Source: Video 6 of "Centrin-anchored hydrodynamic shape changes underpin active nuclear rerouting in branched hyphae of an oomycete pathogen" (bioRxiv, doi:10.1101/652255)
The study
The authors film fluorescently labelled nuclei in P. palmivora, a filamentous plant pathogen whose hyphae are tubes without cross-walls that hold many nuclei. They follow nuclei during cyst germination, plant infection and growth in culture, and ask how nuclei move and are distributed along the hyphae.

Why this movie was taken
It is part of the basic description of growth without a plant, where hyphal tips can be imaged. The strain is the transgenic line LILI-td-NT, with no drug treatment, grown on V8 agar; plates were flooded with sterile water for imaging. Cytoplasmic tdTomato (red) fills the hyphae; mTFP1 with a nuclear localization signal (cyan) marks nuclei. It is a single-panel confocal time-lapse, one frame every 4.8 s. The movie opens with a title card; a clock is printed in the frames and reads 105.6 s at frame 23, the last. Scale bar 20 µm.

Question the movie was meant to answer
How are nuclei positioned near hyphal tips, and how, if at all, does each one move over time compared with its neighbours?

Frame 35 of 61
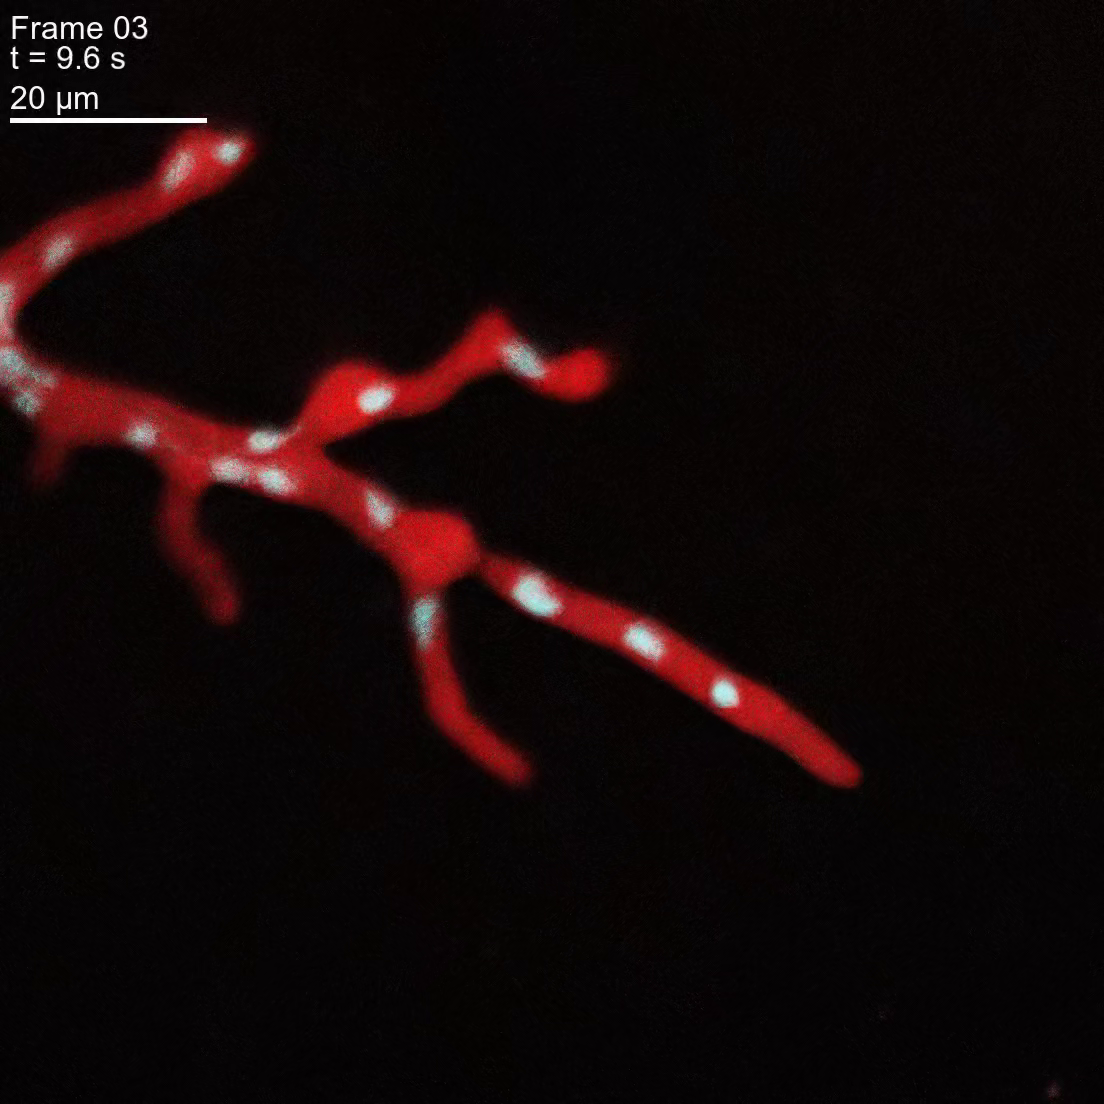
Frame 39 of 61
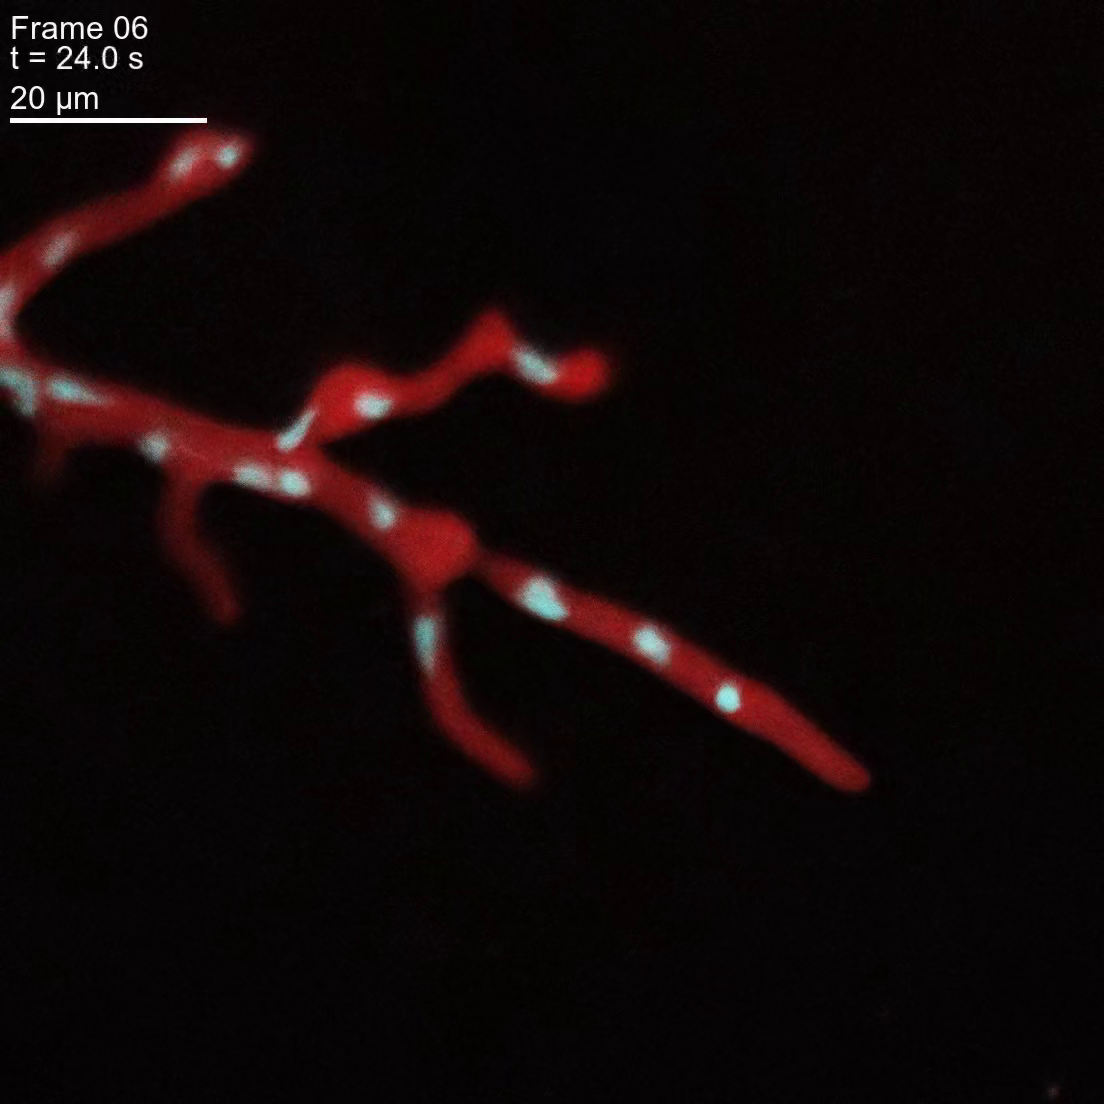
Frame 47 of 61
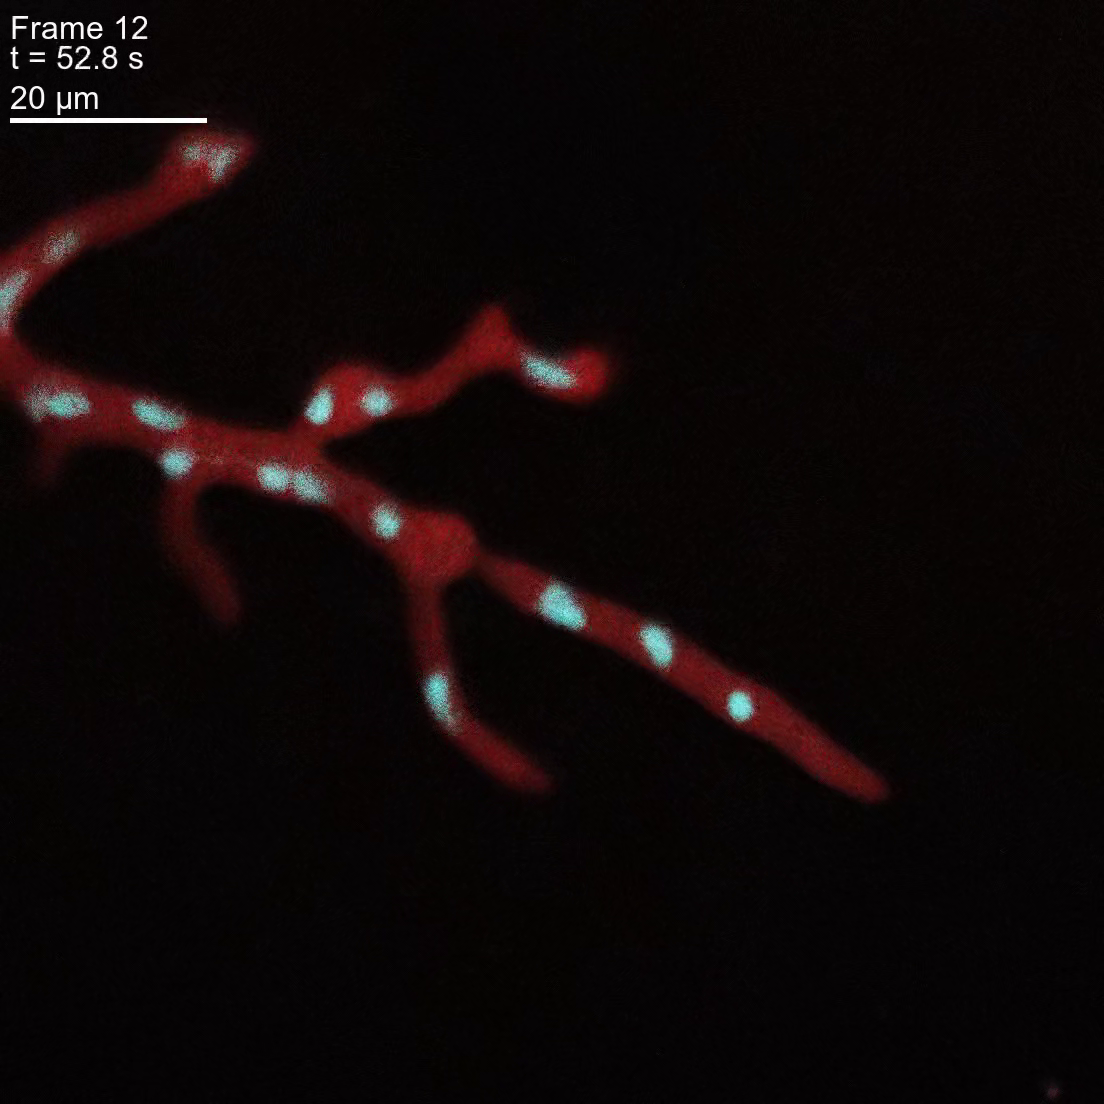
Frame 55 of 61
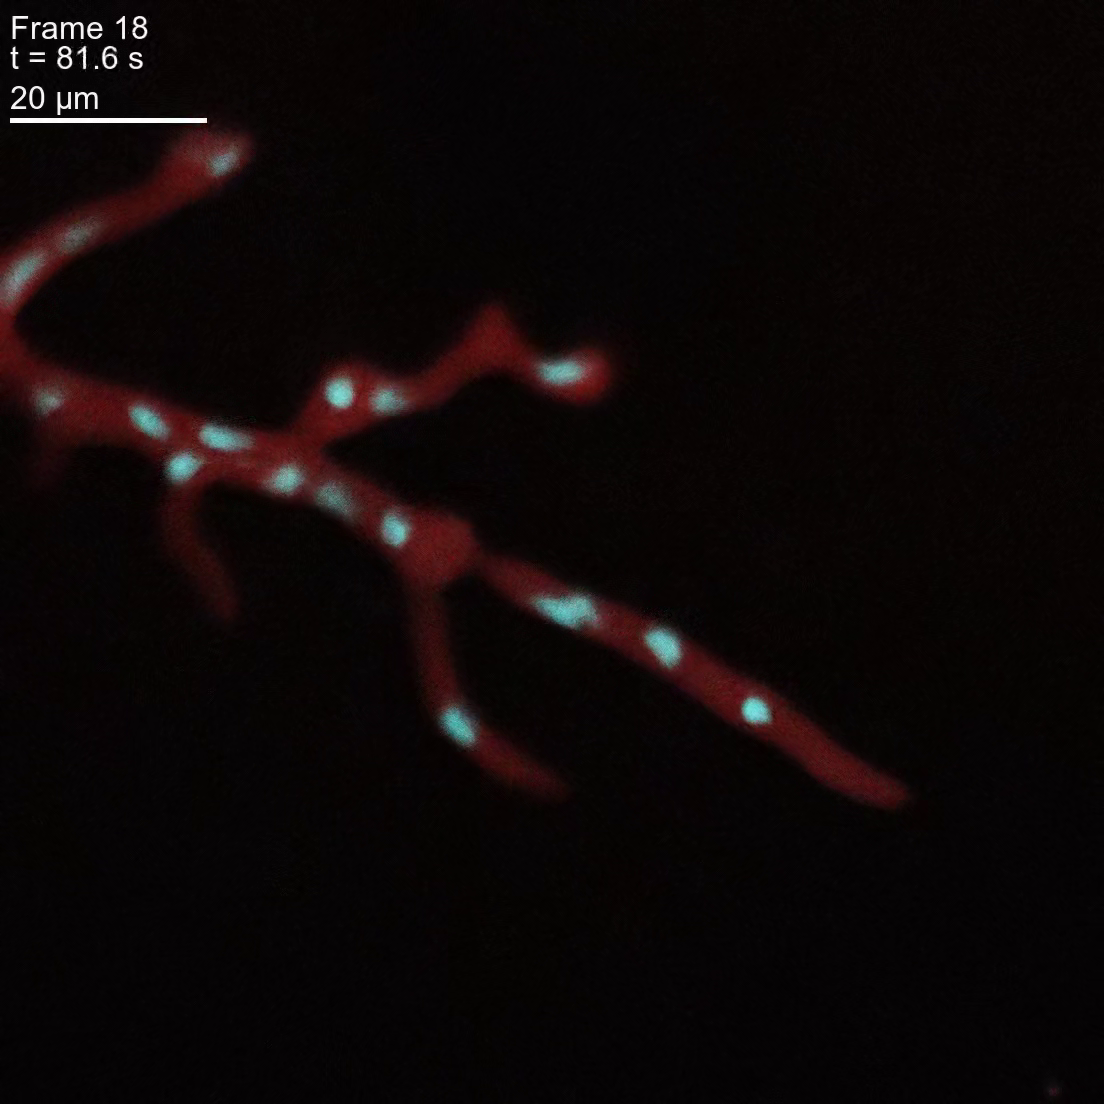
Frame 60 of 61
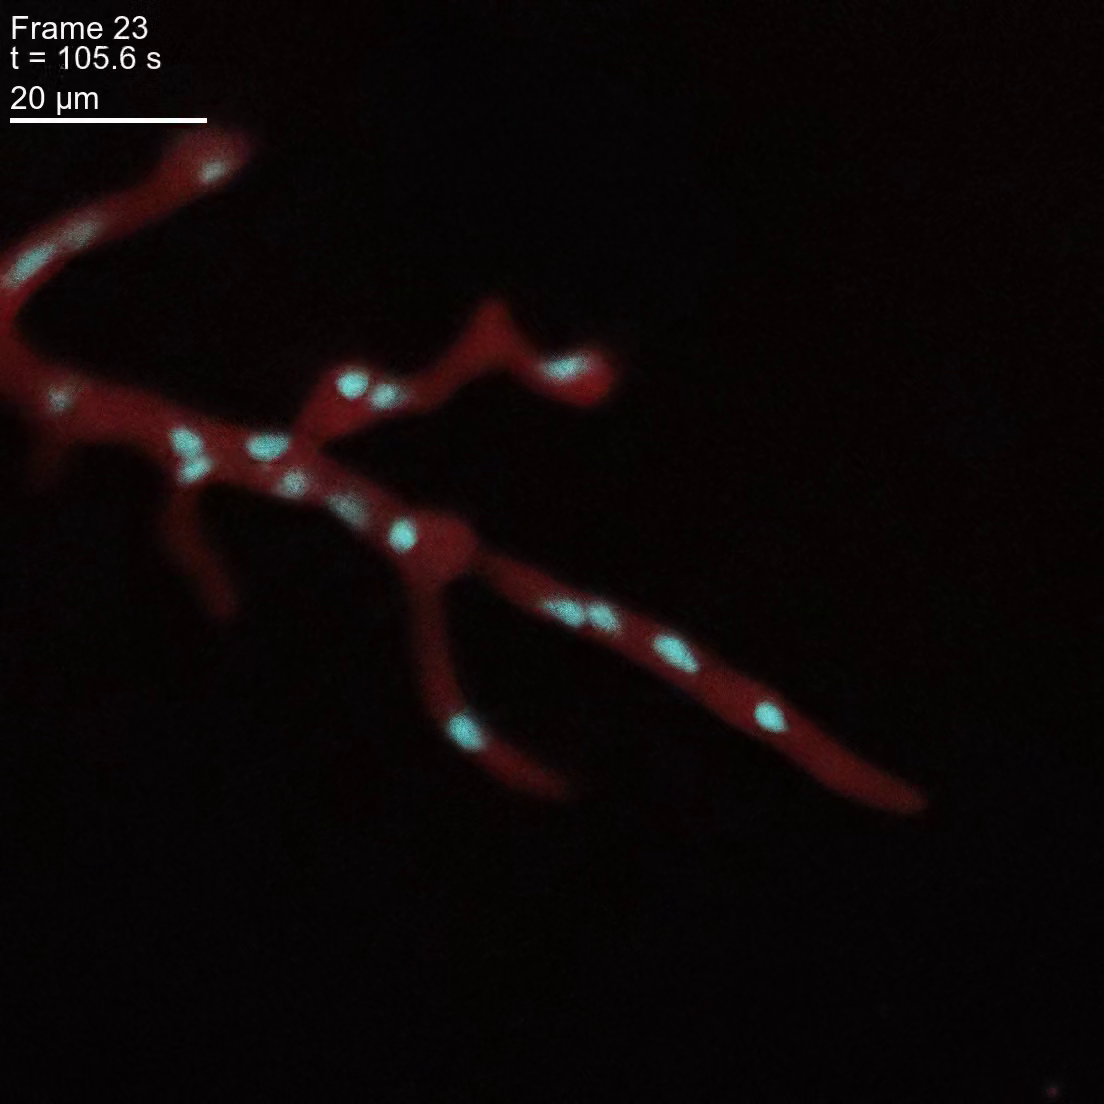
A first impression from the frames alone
Two successive fast nuclei use one side of the trunk while slow nuclei stay on the other, and that side leads toward the fork branch. Frames show two nuclei leaving the rear cluster one after the other, keeping to the same side of the trunk. The first overtakes a nearly stationary nucleus on the opposite side. By the end the leader lies close to the base of the lumpy branch, which opens on that same side and which the spindle-shaped nucleus entered earlier. The fast nuclei reach several times the apex speed of the long hypha, so apical growth alone does not set their pace. Inference: the trunk may have lanes (a microtubule or actin track, or a one-sided stream), and a nucleus's side may bias which branch it enters. Entry of the fast nuclei into the branch is not seen.

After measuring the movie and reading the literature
One fast nucleus passes; lanes not shown
In a branched hypha of a water-mould pathogen one quick nucleus slips past a slow one on the free side of the tube, but a second quick nucleus runs near the middle and does not get past, so the movie does not show separate fast and slow lanes.

Phytophthora hyphae are open tubes shared by many nuclei. The first reader saw two fast nuclei follow one side of a trunk while slow ones kept to the other, and proposed lanes that feed a branch. The tests that would show a lane, a cytoskeleton label, a flow tracer and a filmed branch choice, cannot be run on this material. The tests that could be run mostly went against it.

The speeds are real: 0.26 and 0.22 µm/s for the fast pair, 0.07-0.09 for three slow trunk nuclei and 0.075 for the long apex, with no measurable drift. One of the two, the leader, overtakes a slow nucleus about 4 µm away across the tube and ends beside the base of the lumpy branch. An automatic tracker recovers exactly this overtake.

The shared side fails for one of two. The leader keeps 1.5-2.0 µm from the upper wall; the follower keeps 2.65-3.6 µm, near the middle, and ends touching the slow nucleus without passing it. Side does not predict speed: in the first 24 s an upper and a lower nucleus moved at similar speeds, and the slow nucleus nearly stopped while staying on its side. In Movie 5, one of eight segments gave a nominal side-speed link.

The plain account is passing between nuclei of unequal speed in a narrow tube. In three of three clear passes, one here and two in Movie 5, the passer is on the side opposite the slow nucleus, as geometry nearly requires. I first thought that slow nuclei at branch mouths steer the others. That did not hold: only one of three passers clearly moved aside, and two of the three slow trunk nuclei here are not at the lower mouth. The leader's wall-side path was set before the meeting, so a short local stream remains possible. Its front tapers when it is fast, which would suit the paper's microtubule-dependent nuclei, but the follower hardly tapers, and the mechanism is untested.

The source paper already plots the leader as N7, with its 0.26 µm/s, path and end point, and shows the earlier nucleus, N5, entering the branch. It also says that nuclei bypass near-stationary anchored ones. Bypassing is known in Podospora too. What is left as new is small: the follower's separate line and one named overtake. Whether side biases branch choice cannot be judged from one entry. Low interest.

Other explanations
1. Cytoskeletal lanes, a fixed fast side (about 7%). For: F1 holds 1.5-2.0 µm from the upper wall, before and after meeting S1. Against: F2 takes another line; earlier upper and lower nuclei move alike; 1 of 8 Movie 5 segments.
2. A local one-sided stream (about 13%). For: F1 and F2 outrun the apex, and F1's path was set before it met S1. Against: F1 and F2 speeds are not in step (r = -0.36, n = 16; F1 v S2 +0.55). Not excluded: no tracer.
3. Display, drift or projection artefact (about 3%). Drift is 0.1 px or less. Methods say Z-stacks were overlaid by maximum projection; if so here, depth is lost, but speeds and the order swap stand.
4. Side biases which branch is entered: cannot tell. 1 entry is seen, by an upper-side nucleus; the movie ends before F1 chooses.

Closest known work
Nearest: PMC6775453 (opened at passages), the published mBio version of this study. Same: N7 at 0.26 µm/s, nuclei bypassing anchored ones. Left as new: only the follower's separate line and the named overtake of S1; no side or lane passage was found there. PMC13556228 (opened at passages): in Podospora trichogynes male nuclei stretch, bypass female nuclei and follow microtubules; nocodazole stops them. Same: fast nuclei passing slow ones in a hypha. Differs: fungus, sexual cells, microtubules imaged; no side rule in the passages found. PMC7600787 (opened at passages): review citing streaming and eddy currents in fungal syncytia. PMC8509652 (abstract only): male nuclei in Neurospora trichogynes.

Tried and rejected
(a) Steering by slow nuclei at branch mouths: tested on request, 1 of 3 passers moved aside clearly and 1 of 3 slow trunk nuclei sits at the lower mouth; dropped as the main explanation. (b) A faint green thread and dots ahead of S1, as lane boundary or nuclear tail: too weak and compressed to identify. (c) A common surge of all nuclei: pairwise speed correlations are mixed, -0.51 to +0.55. (d) Movie 5 segment E, rho 0.66, p = 0.013, is 1 of 8 tests, and speed there also goes with distance from the midline (rho -0.77, p = 0.002). (e) Movie 5 'overtake' D1 rejected by eye: the marked slow nucleus is at a crossing hypha. D0 is probable only, near an adjoining hypha. (f) Per-frame wall distances near branch mouths were unreliable; time-averaged walls were used. (g) Right wall of the Movie 5 vertical hypha could not be separated from its outgrowth, so raw x positions are given.

